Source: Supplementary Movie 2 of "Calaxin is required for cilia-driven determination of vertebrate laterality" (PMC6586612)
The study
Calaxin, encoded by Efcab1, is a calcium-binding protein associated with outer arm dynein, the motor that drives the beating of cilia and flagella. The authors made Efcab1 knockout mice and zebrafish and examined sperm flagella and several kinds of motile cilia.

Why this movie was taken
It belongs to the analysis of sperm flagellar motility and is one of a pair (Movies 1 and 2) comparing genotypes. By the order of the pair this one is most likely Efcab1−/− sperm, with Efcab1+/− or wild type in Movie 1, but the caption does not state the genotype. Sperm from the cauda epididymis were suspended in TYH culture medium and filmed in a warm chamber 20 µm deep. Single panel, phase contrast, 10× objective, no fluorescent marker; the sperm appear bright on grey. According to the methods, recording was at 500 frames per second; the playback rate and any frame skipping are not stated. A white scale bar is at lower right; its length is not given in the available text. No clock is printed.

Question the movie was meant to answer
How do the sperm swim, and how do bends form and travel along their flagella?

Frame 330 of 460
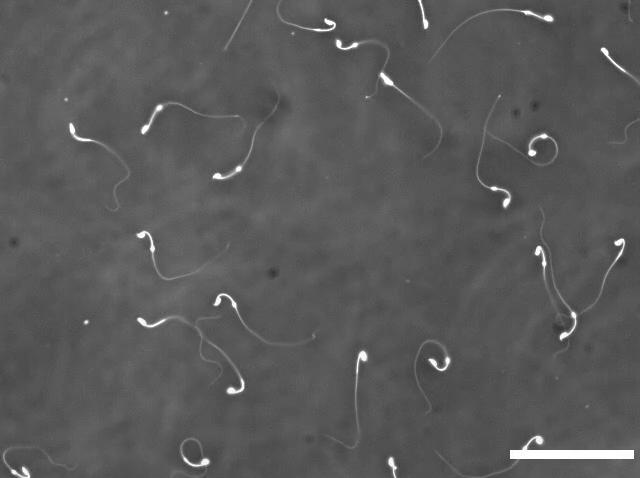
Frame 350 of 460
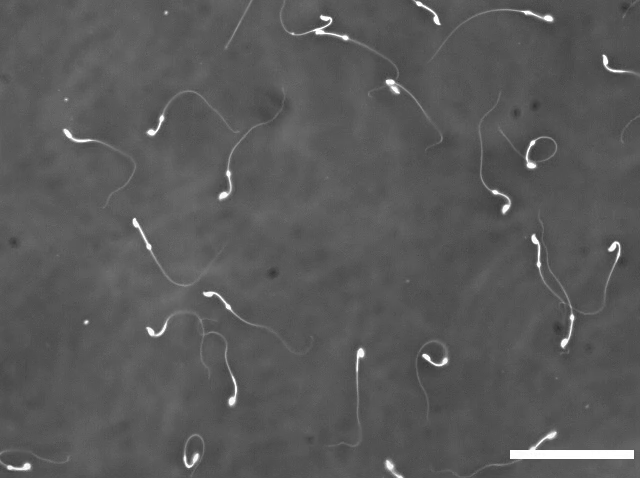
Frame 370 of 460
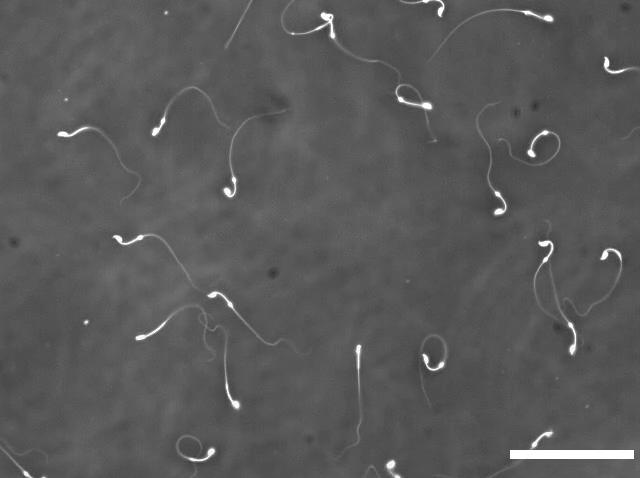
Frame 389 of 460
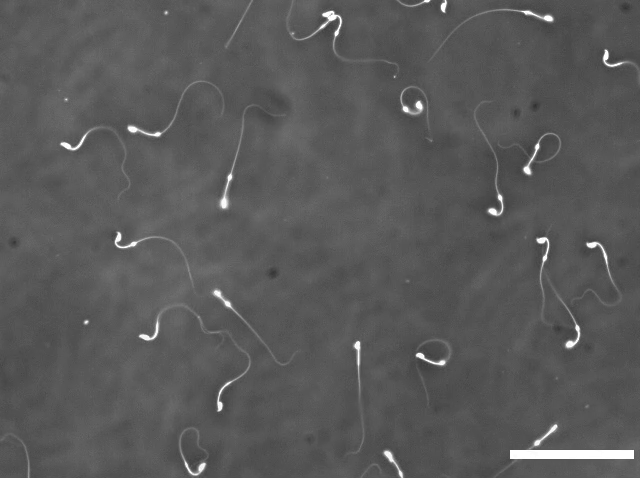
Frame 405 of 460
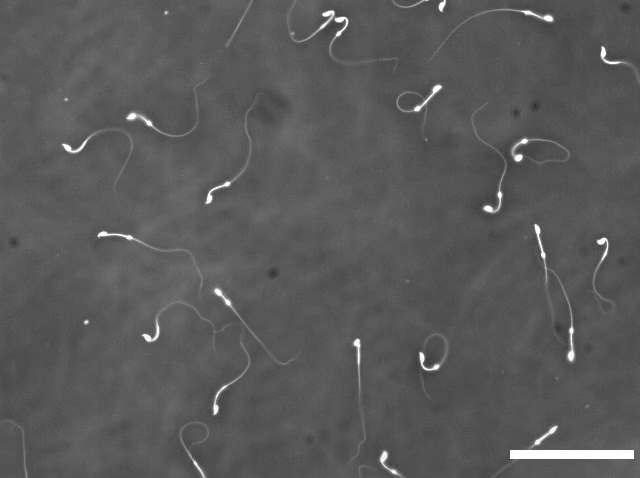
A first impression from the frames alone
A sperm reverses its heading through an out-of-plane fold and a loop. Seen: the head first points away from the tail toward the upper side. The midpiece then shortens to a compact blob (328-350), and by about 355 the head lies on the other side of the bead, toward the tail. The principal piece forms a closed loop (368-407), which opens, and by 420-460 the cell faces roughly opposite to its earlier heading. The notes record tilt and coiling but not this U-turn. Inference: the strong shortening at the flip suggests that the head tips through the depth of the chamber rather than turning only in plane. Biased bending plus roll may therefore be a reorientation manoeuvre, although the 20 µm chamber wall could also force it.

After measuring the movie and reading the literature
Sperm turns around by looping over itself
One mouse sperm turned almost right round when its head doubled back along its own tail and the resulting loop unwound; its midpiece looked briefly too short, as if tipped through the depth of the chamber, but depth was never measured and other sperm in the movie coil without that tipping.

A mouse sperm near the top of Movie 2 swims slowly up and left for about 300 frames, then turns almost completely round. This is seen, in one cell. No frame is duplicated, and one flagellum can be followed throughout, so two cells have not been confused. Head-to-bead distance falls from 24 px at frame 300 to 12 px at 330 while the heading stays at 138°; the head then appears on the other side, and at 364 the distance is 27 px at -22°. The tail forms a closed loop from about 361 to 425, opens, and the cell leaves to the right.

The out-of-plane part is inferred. No test of height was possible. A halo measure meant to show defocus found a sharp head at 312-330, and its later rise is confounded by neighbouring flagellum. What favours tilt is that the midpiece looks half its length with no sideways hook. In two earlier episodes of the same cell, at 96-108 and about 206, the head crossed from side to side in the same shortened way, so crossings number three of three, spaced about one beat apart. At other beats the cell straightened normally in plane. Rolling with a hooked midpiece is therefore my preferred reading, at about 75% for tilt.

What turned this roll into a reversal is unknown. The two earlier crossings did not reverse the cell. The third coincided with a neighbour's flagellum lying across the head from about 280 to 366, and the shallow chamber may also have limited the swing. Tilt is not needed for coiling: four of about 22 sperm in Movie 2 coil, three of them without comparable shortening noticed, and three of the four end with a large heading change. A purposeful manoeuvre is unsupported.

Movie 1 shows no sustained loop among about eight sperm. This small difference could be chance or crowding, and the genotypes are inferred from file order. A blob-length comparison between the movies failed because Movie 1 blobs fragment.

The paper reports slower swimming and arrested pro-hook bends, not turns. Babcock et al. (PMC4354980) already showed, at the same depth and magnification, that mouse sperm roll with the beat through a z-plane posture and abruptly change course. Only the self-loop ending in a near-reversal is left as new: one example of a known kind of behaviour. Isolated cells, a deeper chamber and 3D tracking by genotype would decide the rest.

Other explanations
1. Pure in-plane hairpin, about 25%. FOR: at 342-348 two limbs overlap; sharp head at 312-330; 3 of 4 coilers (right-hand, lower-right, lower-left) coil with no comparable shortening noticed, and blob length stays at 23 px or more through the lower-right coil and about 28 px or more in most right-hand frames before 424. AGAINST: chord 12-15 px with no visible sideways hook at 312-330, then full length at 364.

2. Neighbour's flagellum catches or deflects the head: needed contributor about 25%, sole cause under 10%. FOR: crosses the head about 280-366, gone by about 385. AGAINST: shortening at 96-108 and 206 happens with no tail drawn across the head. Those 2 of 2 earlier episodes did NOT end in reversal, however, which leaves the contact open as the difference.

3. Chamber wall forces the fold: contributor about 30%. FOR: 20 µm depth is about the length of head plus midpiece (about 22 µm in Fig. 2a, my estimate from its bar). AGAINST: 0 loops in Movie 1, reported under the same method. Not testable here.

4. Two overlapping cells: under 2%; one flagellum is continuous.

5. A reorientation manoeuvre or a specific result of calaxin loss: about 10%. Untested; Movie 2 is more crowded and its genotype is inferred.

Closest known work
Nearest, opened at passages: PMC4354980 (Babcock et al. 2014). Same: mouse sperm, 20 µm chambers, 10× objective; roll attempts coupled to each beat; flagellar wave rotates into the z-plane at the roll; productive rolls abruptly change course; release from attachments gives new headings. Differs, and all that is left as new: a head-over-tail fold with a closed self-loop ending in a near-reversal, seen in one cell; not found in the passages I read (not the whole paper or its movies).

PMC6023239 (opened at passages): holography, z excursions about 14 µm, alternating roll direction; no loop turn in the passages read. PMC9502204 (opened at passages): z-plane waves and rolling; no fold or loop found.

Not opened, abstracts only: PMC8387022 and PMC11809349 (rolling and straight swimming), PMC5636881 (sharp flagellar turn in squid sperm), PMC10061002, PMC11178939, PMC10139691 (calaxin and bends or dynein docking).

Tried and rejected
First loop detector missed loops plainly visible at 360-400, so its zero for Movie 1 was discarded. The revised one finds 3 sustained loops in Movie 2 and none in Movie 1; it misses the lower-right coil and flags two or so brief holes that may be crossings, so it is a lower bound.

Blob length in Movie 1 (7 tracks) was below 20 px in 9-62 frames each, with minima down to 0, more often than in most Movie 2 tracks. This goes against foreshortening being special to Movie 2, but values near zero mean the blob broke up at the fixed threshold, so I draw no comparison.

Low values in Movie 2 tracks B (424-433), D (408-457), 'lowmid' and 'cen' come with merging, frame-edge jumps, a nearly immobile cell or jumps to fragments, and were not used. Head-halo defocus test: inconclusive, and at 312-330 against large height. Blob brightness was not used because pixels saturate at 255. Movie 3 is not sperm.

